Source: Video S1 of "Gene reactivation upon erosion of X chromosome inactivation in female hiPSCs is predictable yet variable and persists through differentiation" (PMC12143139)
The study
The authors compare female hiPSC lines that express the long non-coding RNA XIST (XIST+) with lines that have lost it (XIST−, a sign of XCI erosion), and examine X-linked gene expression before and after differentiation.

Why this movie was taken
Four lines (ASD, XIST+; F002, CD and CE, XIST−) went through a cardiac protocol: a GSK3 inhibitor (CHIR99021), then from day 3 a Wnt inhibitor (IWP-4), then RPMI/B-27 medium. The movie is a representative recording of the differentiated cells at day 15. Which line is shown is not stated. It is a single greyscale transmitted-light view; no fluorescent marker is mentioned. The printed word "Live" appears to be a label from the camera software. The paper does not describe the large rounded dark object or the small bodies around it, though the object is presumably the differentiated cells. Scale bar 100 µm. Frame interval and duration are not given, and no clock is printed.

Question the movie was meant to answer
At day 15 of the cardiac protocol, do the cells show any movement of their own, and if so, where and in what pattern?

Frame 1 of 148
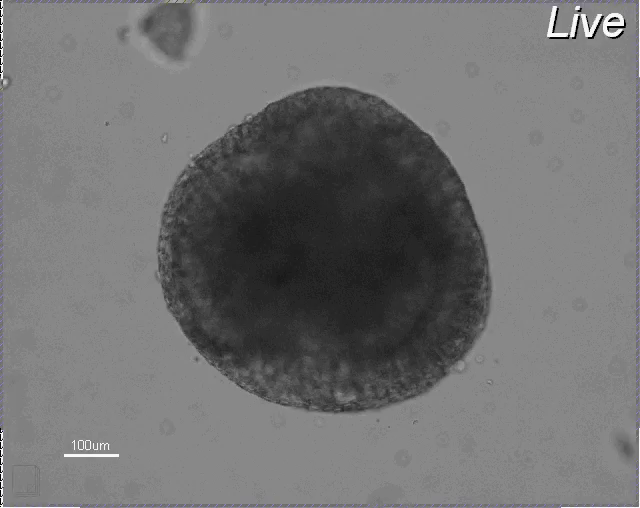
The differentiated hiPSCs have formed a compact, free-standing tissue about 600 µm across, presumably a cardiac aggregate. Its thousands of tightly packed cells absorb and scatter so much light that the core is nearly opaque, while the thinner rim still shows granular, cell-scale texture. The smooth, continuous border suggests that surface cells adhere well and hold the tissue under tension; a few small rounded bodies at the edge are probably shed or dead cells.

The protocol imitates heart development: CHIR99021 blocks GSK3, stabilising β-catenin and pushing pluripotent cells toward mesoderm, and IWP-4 then stops Wnt secretion so that mesoderm can become cardiac. In other hiPSC cultures, cardiomyocytes begin beating within roughly one to two weeks. Spontaneous depolarisation lets calcium in, the sarcoplasmic reticulum releases more, myosin pulls on actin in the sarcomeres, and gap junctions spread excitation so that neighbours shorten together.

The movie tests whether these cells have reached that functional state, and whether any beating is local or shared across the tissue. Here the aggregate is intact and slightly asymmetric, with a flatter upper-left flank, but one frame cannot tell relaxed from contracted muscle, nor show which cells are cardiomyocytes. XIST status cannot be read from it either.

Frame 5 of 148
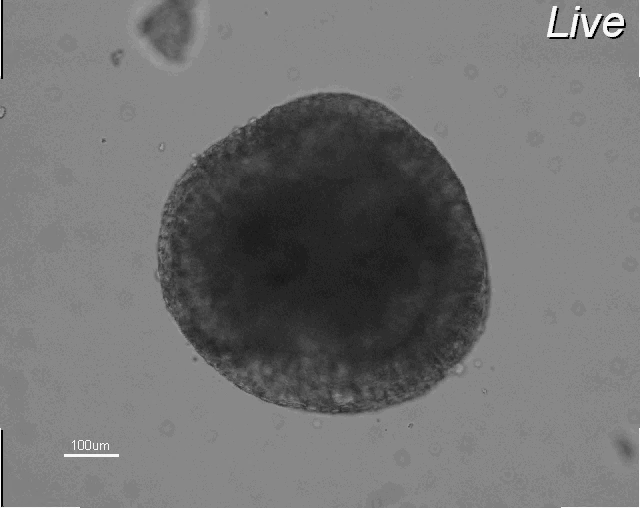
The aggregate is now in a different posture, but these frames do not show it moving there, so nothing yet proves that it generates force. The upper pole sits about 11 µm closer to the core, and the granular tissue beneath it is displaced likewise. The left and right margins differ by about 1 µm, and the lower margin lies 2–3 µm further out. The uneven offsets mean that the tissue has changed shape or tilt, since simple drift would carry all its edges equally.

The recording is blank between the two views, and free debris beside the upper flank has jumped 30–45 µm across that gap. More time has therefore probably passed than three frames, enough for the tissue to have moved more than once unseen.

If cardiomyocytes are present, one view could catch muscle contracted and the other relaxed, but the change of posture does not say which is which. Slow rolling or settling would also fit. The drifting debris shows that the medium is flowing, although flow alone would not easily reshape a cohesive tissue. Continuous frames with reversal and repetition are needed to recognise a beat.

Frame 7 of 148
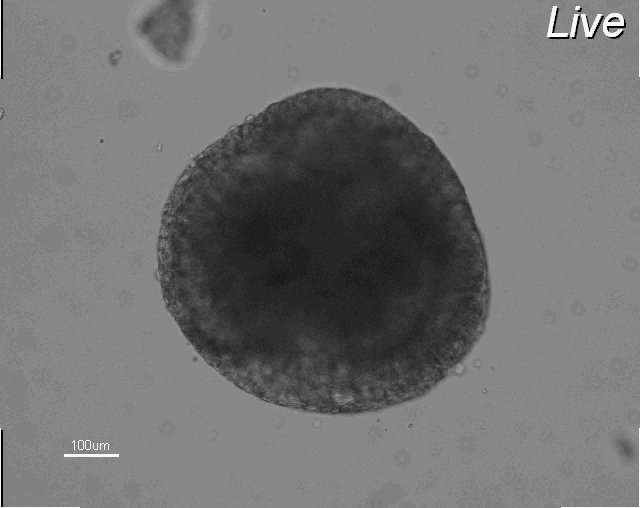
The upper region of the aggregate moves outward: its top pole rises by about 9 µm within two frames, and the granular tissue beneath and the bodies attached to the upper flank move with it. The change is too quick for slow rolling or settling, so the tissue is probably being moved by force from within.

Only the upper third of the picture has been refreshed since frame 5; the rest is the same image repeated. Stillness of the side and lower margins therefore says nothing about the tissue, and I cannot tell whether this is a local bulge or part of a movement of the whole aggregate.

The phase is also open. Cardiomyocytes shortening elsewhere could push or tip the dome outward, as calcium lets myosin pull on actin. Alternatively, the dome could be recoiling as SERCA returns calcium to the sarcoplasmic reticulum and myosin lets go.

Small free bodies beside the upper flank shift slightly away from the tissue as it moves out, so fluid displaced by the aggregate probably adds to any background flow. One fast movement fits a heartbeat-like twitch, but rhythm requires repeats.

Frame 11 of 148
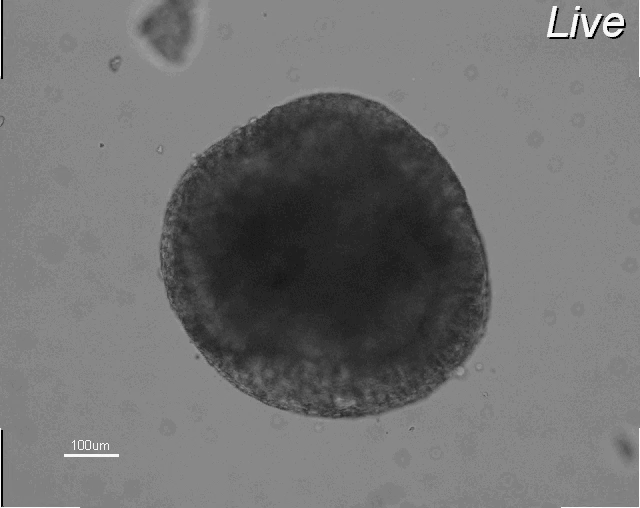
The aggregate returns from its brief excursion and comes to rest, which is most simply read as muscle relaxing after a twitch. The upper pole moves back toward the core by about 9 µm. The left flank comes in by about 7 µm, carrying its attached rounded bodies and changing the granular pattern beneath, while the lower margin moves outward by 7–8 µm and the right margin by about 3 µm. The tissue is therefore both shifting bodily and changing shape.

The flank is fully back by frame 8, when the pole is only just over halfway; pole and lower margin finish by frames 9–11 and then hold. In cardiomyocytes, SERCA and the sodium–calcium exchanger would be clearing calcium, so myosin releases actin and stretched junctions and neighbours recoil. The lag could reflect a spread of excitation, or one region mechanically dragging another.

The outward posture lasted only a few frames, whereas this one persists, so the outward move is the better candidate for contraction. The opposite assignment remains possible. Free debris keeps drifting, by about 8–11 µm, as in a slow flow. One out-and-back movement is not yet a rhythm.

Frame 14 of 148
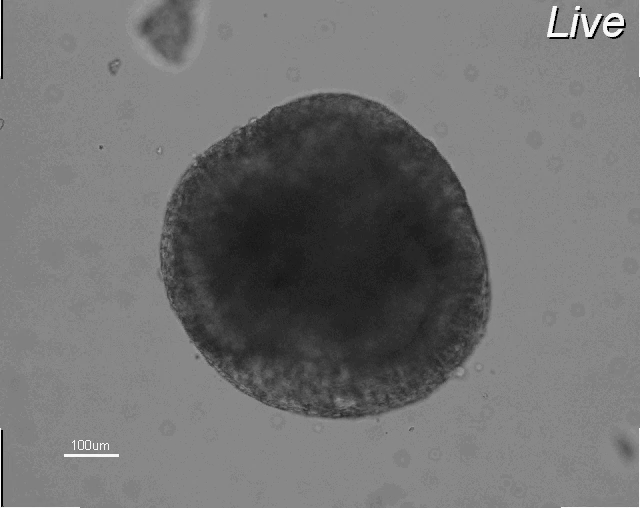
The aggregate stays in the position it reached at frame 11. Its upper pole, left flank and lower margin hold to within about a micrometre, and the granular tissue beneath keeps the same pattern, so no new movement is visible.

This stillness is probably rest between twitches, with cytosolic calcium low and myosin detached from actin. A sustained contraction is the alternative: in cardiomyocytes, the action potential plateau prolongs calcium entry and could keep the muscle shortened. Without a frame interval, I cannot separate the two by duration, and rhythm cannot be claimed until the dome moves out again.

Small free bodies beyond the upper-left flank still drift about 3–4 µm while the tissue stands still. Displaced fluid therefore cannot easily explain all of their motion, and a slow background flow probably contributes.

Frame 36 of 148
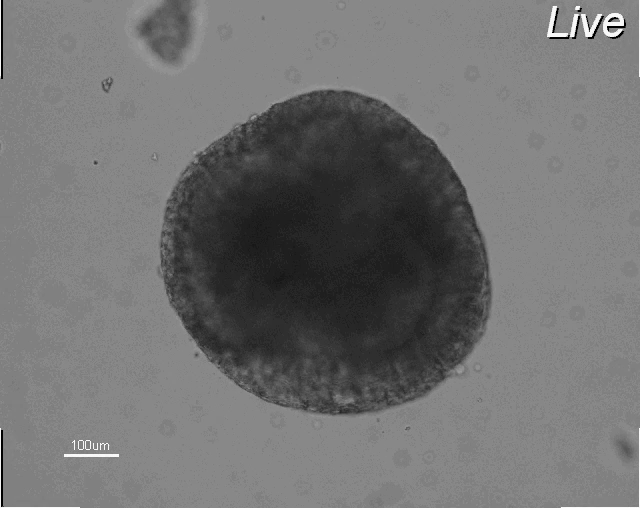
The aggregate twitches twice in this interval, and the repetition makes cardiac beating the likeliest explanation. The upper pole peaks near frames 21 and 34, 13 frames apart, moving out about 12 µm each time; between them the tissue returns and rests from about frame 24 to 30. At the current frame it is relaxing from the second twitch: the pole has recovered a little under half its travel.

The movement has an order. The left flank swings out about 6–7 µm and the right margin moves in by about 2 µm first; the pole peaks one to two frames later, when the flank is already returning, and by frame 36 the flank is fully back. The lower margin moves inward by up to 13 µm as the pole rises, so much of the tissue shifts together. Cardiomyocytes in a lower or hidden part, shortening as calcium rises, could tip the aggregate and push the dome outward.

Short excursions between longer rests suggest that the held position is relaxed muscle. Size is unchanged, so the tissue has not remodelled. Free bodies have drifted 30–40 µm without jerking along, so background flow is unlikely to drive the twitches.

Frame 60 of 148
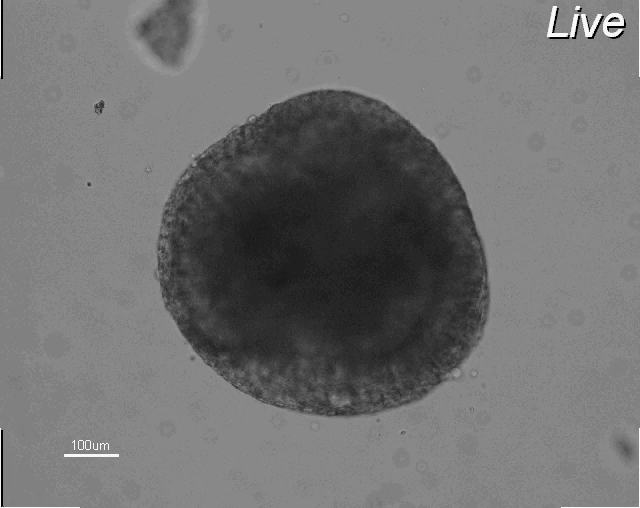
The aggregate is beating with a repeatable cycle: one brief excursion, a quick return and a long rest. The top pole falls about 10 µm from its peak at frame 47 within two frames, settles through about frame 58, then rises abruptly by the current frame, which is at or just before the next peak, some 13 frames after the last. The long held position is therefore most likely relaxed muscle.

Each twitch starts at the left flank. By frame 45 the flank is out about 7 µm while the pole is halfway up; at frame 48 the flank is fully back while the pole is still descending. The lower margin moves inward as the pole rises. Shortening cells, probably hidden in the core or lower side, seem to swing the tissue first toward the left and then toward the pole, deforming it as they do.

Free bodies drift steadily but are nudged away from the left flank as it swings out, so the aggregate moves fluid. A regular pause suggests pacemaker-like depolarisation, though voltage and calcium are not measured here. Size and texture are unchanged, but the resting tissue has slid about 4 µm toward its lower side.

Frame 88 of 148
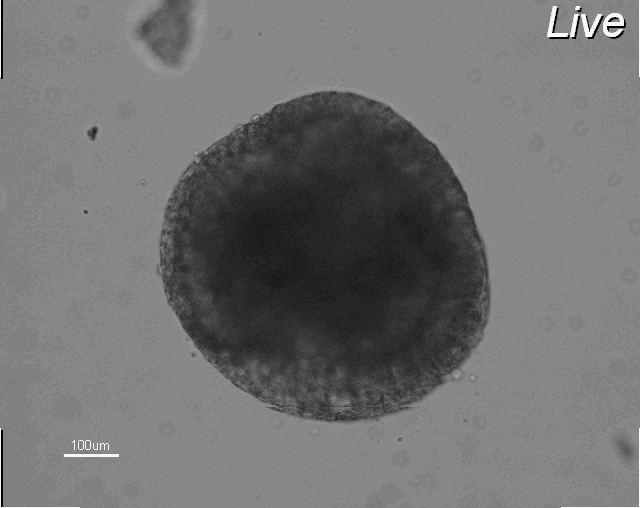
The aggregate keeps beating with the same slow–fast pattern, peaking near frames 61, 74 and 87, 13 frames apart, and by the current frame it is starting to relax. Its height and width at rest, about 590 µm, and its rim texture are unchanged, so the muscle neither tires nor reshapes the tissue visibly. The resting tissue does slide 2–3 µm toward its lower side.

The pole settles by about frame 78 and rests through frame 84. At frame 85 the left flank is already out by 4–5 µm, while the pole has risen only about 2 µm. The pole peaks at frame 87, about 11 µm out. In the current frame the flank is back but the pole is still near its peak. The lower margin appears doubled because the picture joins two instants. The flank therefore leads both the rise and the fall, which could reflect spreading excitation or simply the way hidden muscle tips the aggregate.

A separate out-of-focus fragment does not follow the twitches, arguing against stage vibration, while free debris drifts about 50 µm independently. The drive is therefore almost certainly internal, most likely cardiomyocytes paced by spontaneous depolarisation, although their location remains hidden.

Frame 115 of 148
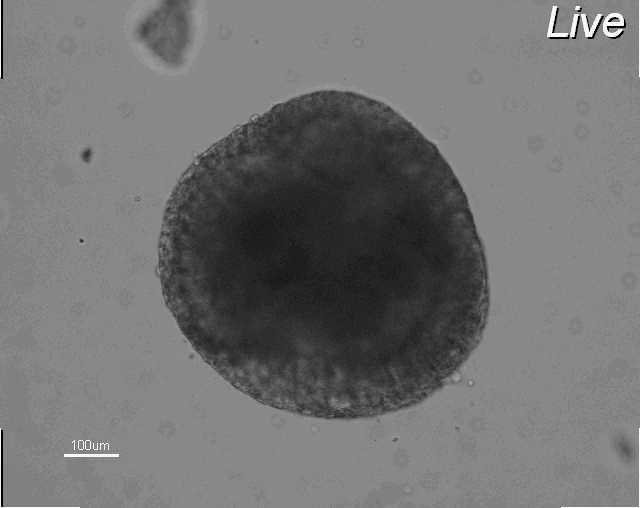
The aggregate keeps beating regularly. It peaks near frames 101–102 and 114–115, 13 frames apart, matching the cycle seen around frame 60, and the upper pole travels about 12–13 µm each time. Such stability suggests that a dominant pacemaker, probably cardiomyocytes depolarising spontaneously, recruits its neighbours through gap junctions; competing pacemakers would tend to scatter the intervals. Size and rim texture at both peaks are the same, so the tissue shows no sign of tiring or remodelling.

After the first peak the pole is almost back within two frames and the tissue lies nearly still through frame 111, probably with cytosolic calcium low and the pacemaker drifting toward threshold. By frame 112 the left flank is out about 7 µm, its full excursion, while the pole has risen only a little over halfway. At the pole's peak the flank is already halfway back, so the flank leads again. A fixed order is consistent with a fixed arrangement of contractile cells, but a movement sequence is not a conduction path, and tipping by hidden muscle remains plausible. Free debris drifts another 40–50 µm without disturbing the rhythm.

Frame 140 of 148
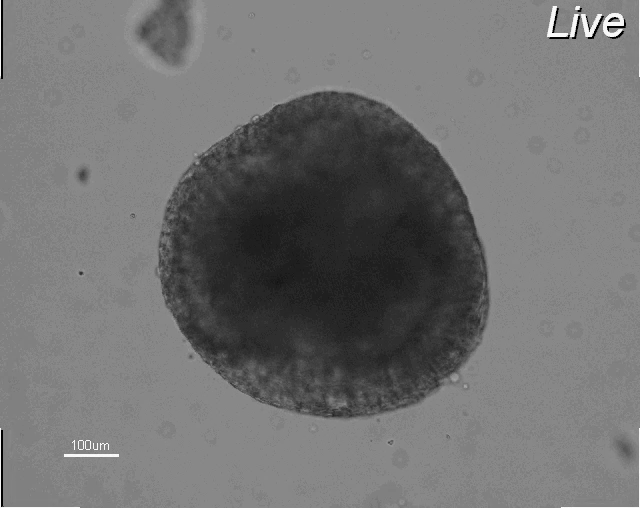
The aggregate goes on beating steadily, with one strong excursion per cycle. It completes about two more cycles, with peaks near frames 127 and 140, so the spacing is still about 13 frames. The absence of extra twitches during the rests fits a single dominant pacemaker with gap-junction coupling, although neither is measured here, and a contractile subset moving passive neighbours would look much the same.

After frame 127 the upper pole drops about 12 µm, with over half of the fall done by frame 129 and nearly all by frame 130. It then lies nearly still through frame 138 before rising again within two frames. During the quiet phase, cardiomyocytes would probably keep cytosolic calcium low until the next spontaneous depolarisation. Rise and fall are both too brief here to compare the speeds of shortening and relaxation.

Near this peak the size and rim texture match frame 115, so the tissue is neither weakening nor remodelling. The left flank again goes first: at frame 139 it is out 7 µm while the pole is about halfway, and by frame 140 it is returning. The lower margin moves inward by about 11 µm as the pole rises, so pole and lower side shift together while the left side moves differently.

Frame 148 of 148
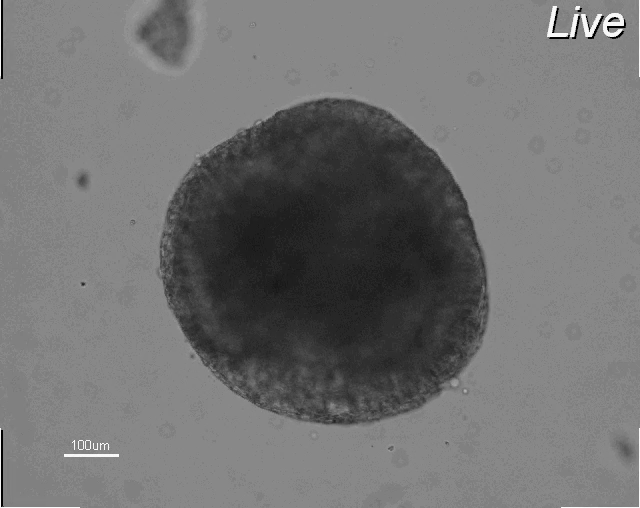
The aggregate relaxes from its last recorded beat and ends the movie in the resting phase. The upper pole falls about 12 µm from its peak, a little under half of it within one frame and nearly all by frames 143–144, then lies still through frame 148. Cytosolic calcium is probably low again by then, with pacemaker cells drifting toward a threshold that, at about 13 frames per beat, would come after the recording stops.

The left flank is back by frame 141, again ahead of the pole. The lower margin moves outward by about as much as the pole falls; its order cannot be read, because frame 141 joins two instants at that margin. Height and width end near 590 µm, so the tissue does not stay shortened. During the beat, pole and lower margin shift together by 11–12 µm while tissue in the left rim moves much less along that direction. The aggregate therefore both rocks and deforms, and a contractile subset could be moving passive neighbours.

At day 15 these cells show regular, self-generated beating that moves the whole aggregate, most likely driven by cardiomyocytes. The movie cannot reveal their location, number, or XIST status.

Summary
At day 15 the differentiated hiPSCs form a cohesive, spheroid-like tissue about 590 µm across that beats, most likely through cardiomyocytes. In other hiPSC cultures, coupled calcium and membrane clocks drive automaticity [PMC13466060], and gap-junction protein connexin 43 lies at cell borders in spontaneously beating tissue [PMC5496874]; none of this was measured here.

The aggregate makes eleven excursions, peaking near frames 7, 21, 34, 47, 61, 74, 87, 101, 114, 127 and 140, so one every 13–14 frames. Each is brief: the left flank swings out first by up to 7 µm, the upper pole follows by about 12 µm as the lower margin moves in, then all return and rest. The long hold is probably relaxation. Frame 1 looks like a peak, but blank frames follow it, so it cannot be joined to the series.

The tissue keeps its resting size to frame 148, but its resting position creeps about 10 µm toward the lower side.

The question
The movie answers this clearly for movement and rhythm, but only partly for location. The tissue moves by itself, with sharp, reversible twitches separated by longer rests. Frames 61, 101, 114, 127 and 140 are peaks; frames 105–111, 131–138 and 144–148 are rests. Neither the out-of-focus fragment nor the opposite background body follows the twitches, which argues against stage vibration, and steadily drifting debris argues against flow as the driver. The whole aggregate rocks and deforms in the same order each beat, left flank before pole, but the contractile cells cannot be placed from this. Some frames repeat or join two instants, so timing is good only to a frame or two. Without a clock, beats per minute are unknown, and neither cardiomyocyte identity nor XIST status can be read.

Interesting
1. The left flank leads in all ten beats whose start is recorded, ahead of the upper right shoulder at the same height in the picture, and it is returning when the pole peaks. I am confident of the order and unsure of the cause. A lag near a tenth of the cycle is probably long for excitation crossing 590 µm, so mechanical tipping by off-centre muscle seems likelier. Fast light-sheet calcium imaging, then cardiac troponin T staining of the same aggregate, would separate these.

2. Between rests at frames 11 and 148, the tissue slides about 10 µm and turns about 2.5° almost rigidly. I am confident of both. The out-of-focus fragment also creeps about 8 µm, but the opposite background body moves under 2 µm, so stage drift does not explain it. The tissue is probably loosely held, and flow or ratchet-like beating could move it. Stopping contraction with blebbistatin under the same flow would separate these causes.

3. The core stays nearly opaque in a wide tissue; in growing tumour spheroids, oxygen loss can leave a hypoxic or dead centre [PMC7455028]. Thickness alone could explain the darkness, so core hypoxia or death is a guess. Sections stained for hypoxia, cleaved caspase-3 and troponin T would test it.

